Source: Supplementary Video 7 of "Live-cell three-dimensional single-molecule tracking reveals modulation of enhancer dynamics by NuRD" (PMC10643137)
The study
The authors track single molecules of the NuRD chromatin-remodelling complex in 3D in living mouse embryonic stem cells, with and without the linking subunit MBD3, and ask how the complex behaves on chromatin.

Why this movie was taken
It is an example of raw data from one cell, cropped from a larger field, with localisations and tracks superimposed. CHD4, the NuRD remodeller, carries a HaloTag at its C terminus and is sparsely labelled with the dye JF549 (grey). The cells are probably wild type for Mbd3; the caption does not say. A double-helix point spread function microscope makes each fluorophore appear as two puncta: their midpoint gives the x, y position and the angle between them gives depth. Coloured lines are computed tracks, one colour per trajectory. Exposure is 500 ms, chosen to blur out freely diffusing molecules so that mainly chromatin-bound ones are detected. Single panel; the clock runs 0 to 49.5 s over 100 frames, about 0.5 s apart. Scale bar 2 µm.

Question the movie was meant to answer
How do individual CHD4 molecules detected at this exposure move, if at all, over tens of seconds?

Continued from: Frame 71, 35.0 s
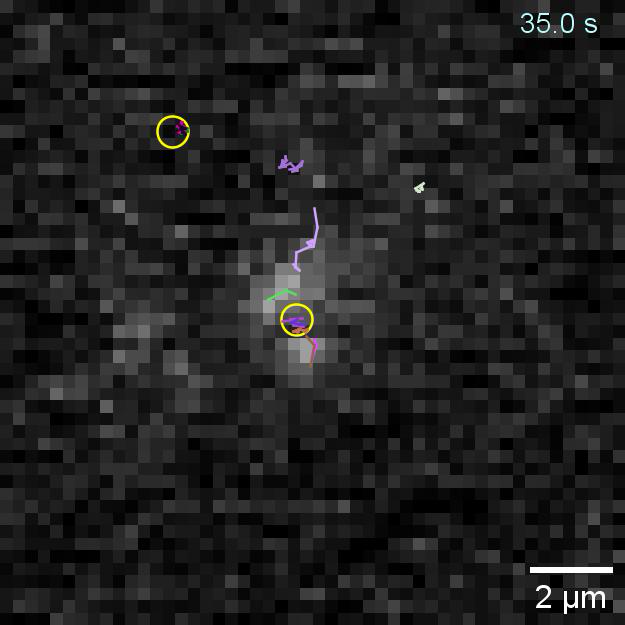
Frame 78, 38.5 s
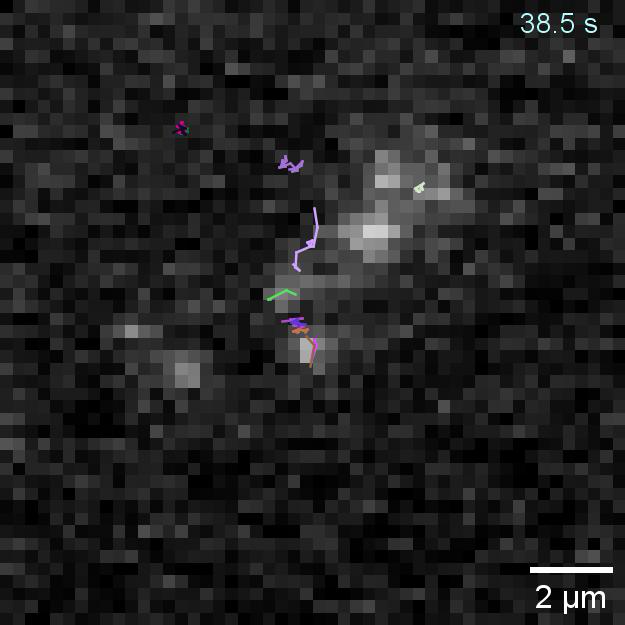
A mobile CHD4 probably pauses beside the held molecule, then diffuses away and slows elsewhere. At 35.5 to 36.0 s an unlocalised pair, with puncta about 1.4 µm apart, stands roughly 1.7 µm from the held molecule. It disperses by 37.0 s, and broad haze spreads about the lost newcomer's old site at 37.5 and 38.0 s. By 38.5 s the light gathers into several brighter patches 0.6 to 1.5 µm from that site. One molecule caught transiently by chromatin would fit, but several could contribute, and this is not evidence that the newcomer has returned.

The held CHD4 is last localised at 36.0 s, within about 0.2 µm of its 35.0 s position. One compact punctum and a faint partner remain there at 38.5 s, so it is probably still bound but too dim to detect. If so, its hold reaches about 20 s.

The steadiest CHD4 has shown no clear pair since 35.0 s, making a brief flicker less likely, though bleaching, a longer dark state and unbinding all remain possible. The dim, unlocalised pair about 3.4 µm from the held molecule keeps its place for a sixth second, which favours a slow or bound CHD4.

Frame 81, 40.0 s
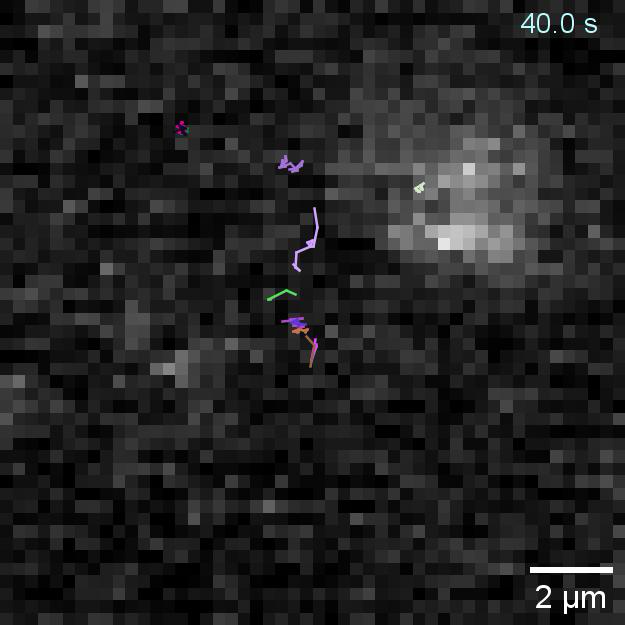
A mobile CHD4 probably lingers near the newcomer's old site, then escapes into faster diffusion. Its light is elongated but still resolves into two main patches at 39.0 and 39.5 s, about 1.3 to 1.5 µm apart, and their midpoint shifts only about 0.4 µm per frame. By 40.0 s it has spread into a cloud roughly 3 µm across, centred about 1.6 µm further on. A slow phase followed by dispersal fits transient chromatin contacts and then release, although movement out of focus would also broaden the light, and several molecules could contribute. The software localises nothing here.

The held CHD4 drops abruptly to a trace at 39.0 s, with both puncta losing light together, and is gone by 39.5 s. That ends about 21 s at one site; bleaching, a dark state and unbinding remain possible, so this is not a measured residence time.

The dim, unlocalised pair persists through 40.0 s within roughly 0.3 µm, with no clear loss of brightness, consistent with another slow or bound CHD4.

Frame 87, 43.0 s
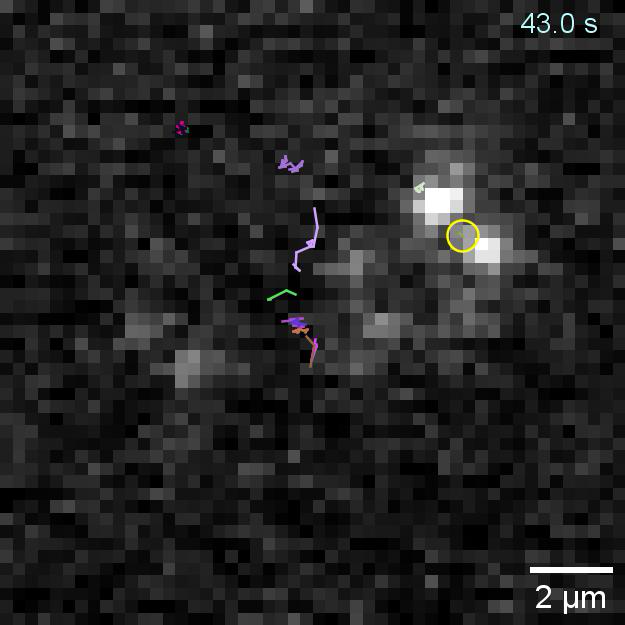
A CHD4 molecule is probably captured by chromatin here. The broad cloud seen at 40.0 s has mostly faded by 40.5 s, leaving dim patches that form a recognisable pair by 41.5 s. By 42.0 s the pair is bright and compact, with puncta about 1.6 µm apart, and the software localises it. Its midpoint then moves less than about 0.1 µm through 43.0 s, as expected for CHD4 held on a constrained segment. It lies roughly 0.7 µm from the cloud's centre, so the molecule I thought had escaped may have been recaptured nearby, but a different molecule binding or entering focus is equally possible. It is about 1.5 µm from the newcomer's old site, so this is not renewed binding there.

The dim, unlocalised pair persists near its old place, strengthening the case for another bound CHD4. A second faint pair, about 1.8 µm from the held molecule's old site, is visible at 41.5 and 43.0 s with little shift, perhaps another slow CHD4. The held molecule itself shows no clear return.

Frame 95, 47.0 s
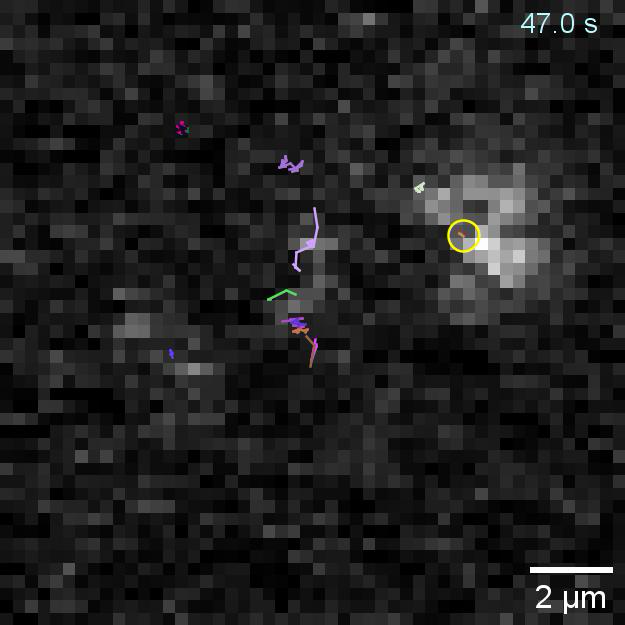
The CHD4 captured at 42.0 s stays chromatin-bound for at least 4.5 s, then probably starts to come loose. Its bright, compact pair barely moves through 46.5 s, with the midpoint within about 0.2 µm, as expected on a constrained chromatin segment. The software misses it at 43.5 s although it is as bright as before, so a broken track need not mean unbinding. At 47.0 s one punctum nearly collapses and the light spreads into an uneven patch about 3 µm across. The software still marks the old position, but no compact pair supports it. Release during the exposure would fit, as would a change in depth. A weaker patch has stood about 1.8 µm from this molecule since 42.0 s, so overlap with a second CHD4 is also possible.

The dim pair is now localised, at 44.5 to 46.0 s, with positions within about 0.2 µm. It remains faintly visible in place at 47.0 s, about 15 s after it appeared, which strengthens the case for another bound CHD4 that was mostly too faint to detect. An extra spot flashes beside it only from 45.0 to 46.0 s, perhaps a brief visit by a further CHD4. The second faint pair near the held molecule's old site is gone by 44.5 s, so its contact, if real, was probably brief.

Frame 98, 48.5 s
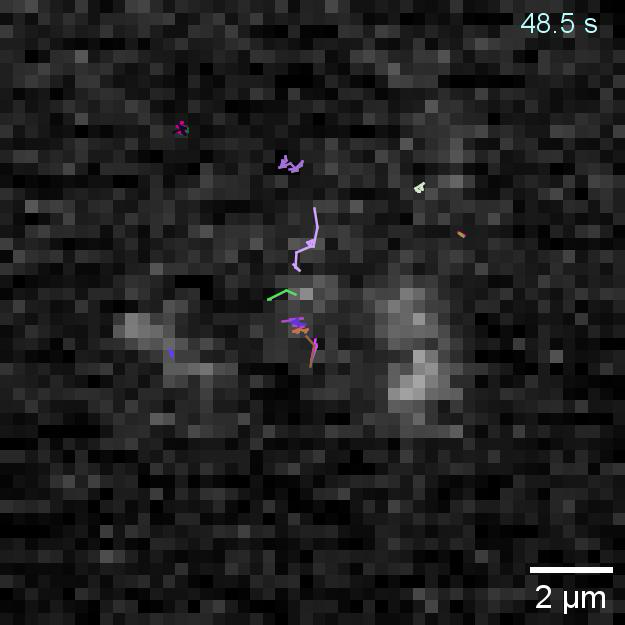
The CHD4 captured at 42.0 s probably comes off its chromatin segment and moves away through the nucleoplasm, which supports release as the meaning of the 47.0 s disruption. Its site has no compact pair afterwards. Instead, two blurred patches have a midpoint about 1.1 µm away at 47.5 s, then shift roughly 2.0 and 1.5 µm by 48.0 and 48.5 s, ending about 3 µm from the site. Such steps dwarf the 0.2 µm jiggle seen while it was held, so a drifting chromatin segment is an unlikely carrier. They are nearer the 1.1 µm expected in 0.5 s from the fast CHD4 fraction measured at 0.65 µm²/s in other wild-type embryonic stem cells [PMC4942838]. The pair rotates by about 30° over that last second, suggesting a change in depth. The software localises none of this, and one of the 48.0 s patches lies where the weaker companion stood, so a second CHD4 remains possible.

By contrast, the dim pair stays within about 0.2 µm, blurring slightly at 48.5 s, so this CHD4 has probably been bound for about 16 s. Near the held molecule's old site, a faint patch has stayed put since 45.5 s with a weaker partner about 1.4 µm away. This is perhaps one more dim, slow CHD4, centred about 1.2 µm from that site and so not clearly the held molecule returning.

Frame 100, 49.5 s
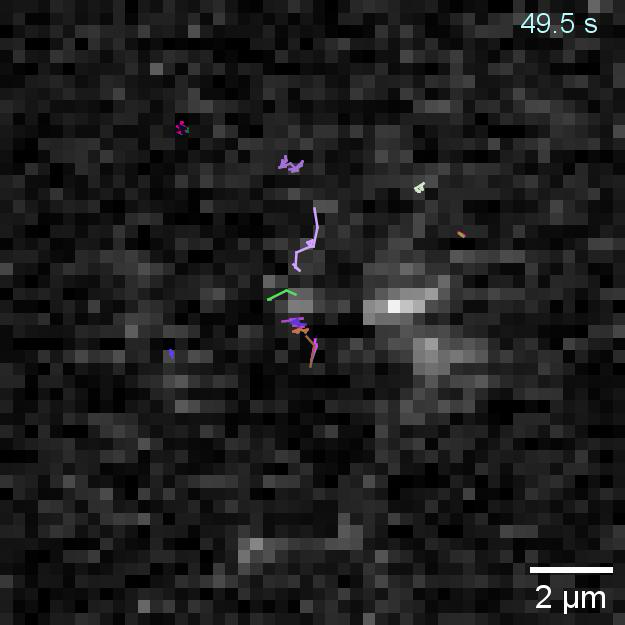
The mobile CHD4 probably slows again in a new neighbourhood, perhaps through brief contacts with chromatin. Its midpoint shifts only about 0.2 to 0.3 µm per frame, against 2.0 and 1.5 µm in the two preceding steps, and its puncta settle near one emitter's 1.5 µm spacing. The pair still rotates by roughly 30° and light smears around it, so depth is probably changing. With no localisation, stable capture cannot be claimed, and a second emitter is possible.

The dim pair fades at 49.0 s and is almost at background by 49.5 s; bleaching, blinking, a depth change or unbinding remain possible, about 17 s after it first appeared.

Overall, bound CHD4 mostly jiggles within about 0.2 µm of a mean position for seconds to more than 30 s, with occasional larger excursions, while other signals suggest slow movement between contacts. Fading dye, lost focus and missed localisations mean these durations are not true residence times.

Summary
NuRD's remodeller CHD4 alternates between diffusing through the nucleoplasm and binding chromatin, whose own jostling moves bound molecules. Here sparsely labelled CHD4 shows a range of behaviours. The steadiest molecule is visible from the start to 34.5 s, within 0.2 µm of its mean position, probably on constrained chromatin. A neighbour wanders over 0.6 µm until 8.0 s, and a newcomer stays local from 7.5 to 12.5 s. Another molecule, tracked from 9.5 s, pauses for about 2 s, then moves off by 13.5 s; broken localisations follow at 15.0 to 16.5 s. From 18.0 s a CHD4 is held near one site until about 39 s, with detection gaps, while mobile light repeatedly appears beside it. Two dimmer emitters also stay put, one from about 1 to 24.5 s and never localised, the other from about 32 to 49 s and localised only briefly. A further CHD4 settles at 42.0 s, stays within about 0.2 µm until 46.5 s, then probably releases. At 49.5 s a mobile signal is still shifting. Bleaching, blinking and focus loss leave most endings ambiguous.

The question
The movie answers this partly. Detected CHD4 molecules mostly jiggle locally: the steadiest keeps within 0.2 µm of its mean position for over 30 s, a full spread of about 0.3 µm (compare 13.5 and 23.5 s). The brighter molecule held from 42.0 s spreads less, so some of this is probably localisation error. Others move further, by 0.6 µm over several seconds, or about 1.5 µm net on the track from 9.5 to 14.5 s, although its early steps are uncertain. At 38.5 and 49.5 s, blurred, unlocalised light shows that some mobile CHD4 survives the long exposure. One cell, with few molecules and uncertain track links, cannot establish how common each behaviour is, whether motion is truly confined, how long binding lasts, whether each CHD4 is in NuRD or what MBD3 does.

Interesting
1. One CHD4 switches from local jiggling to steps of 0.3 to 0.4 µm at 12.5 to 13.5 s. Its chromatin may have become freer, since single histones and bound regulators elsewhere switch between two low-mobility states within seconds [PMC10954219], or CHD4 may have been released and recaptured. Confidence is moderate for the shift, low for the cause. Imaging CHD4 with a labelled nearby locus would separate these, with fixed cells giving the error.

2. Mobile light recurs beside the site held from 18.0 to about 39 s, whose pair dims at 32.0 s but is not lost. This could be a local CHD4-rich region or repeated binding, but chance overlap is plausible. Confidence is low. Dense localisation maps, tested against random positions, and two-colour labelling would help.

3. CHD4 seems to settle at 42.0 s and depart in steps of 1 to 2 µm after 46.5 s, then slow, suggesting brief contacts between longer holds. Such steps approach those expected of the fast CHD4 fraction in embryonic stem cells [PMC4942838]. Confidence is moderate for release, low for the contacts. Faster exposures with a brighter dye, and binding or ATPase mutants, could test this.

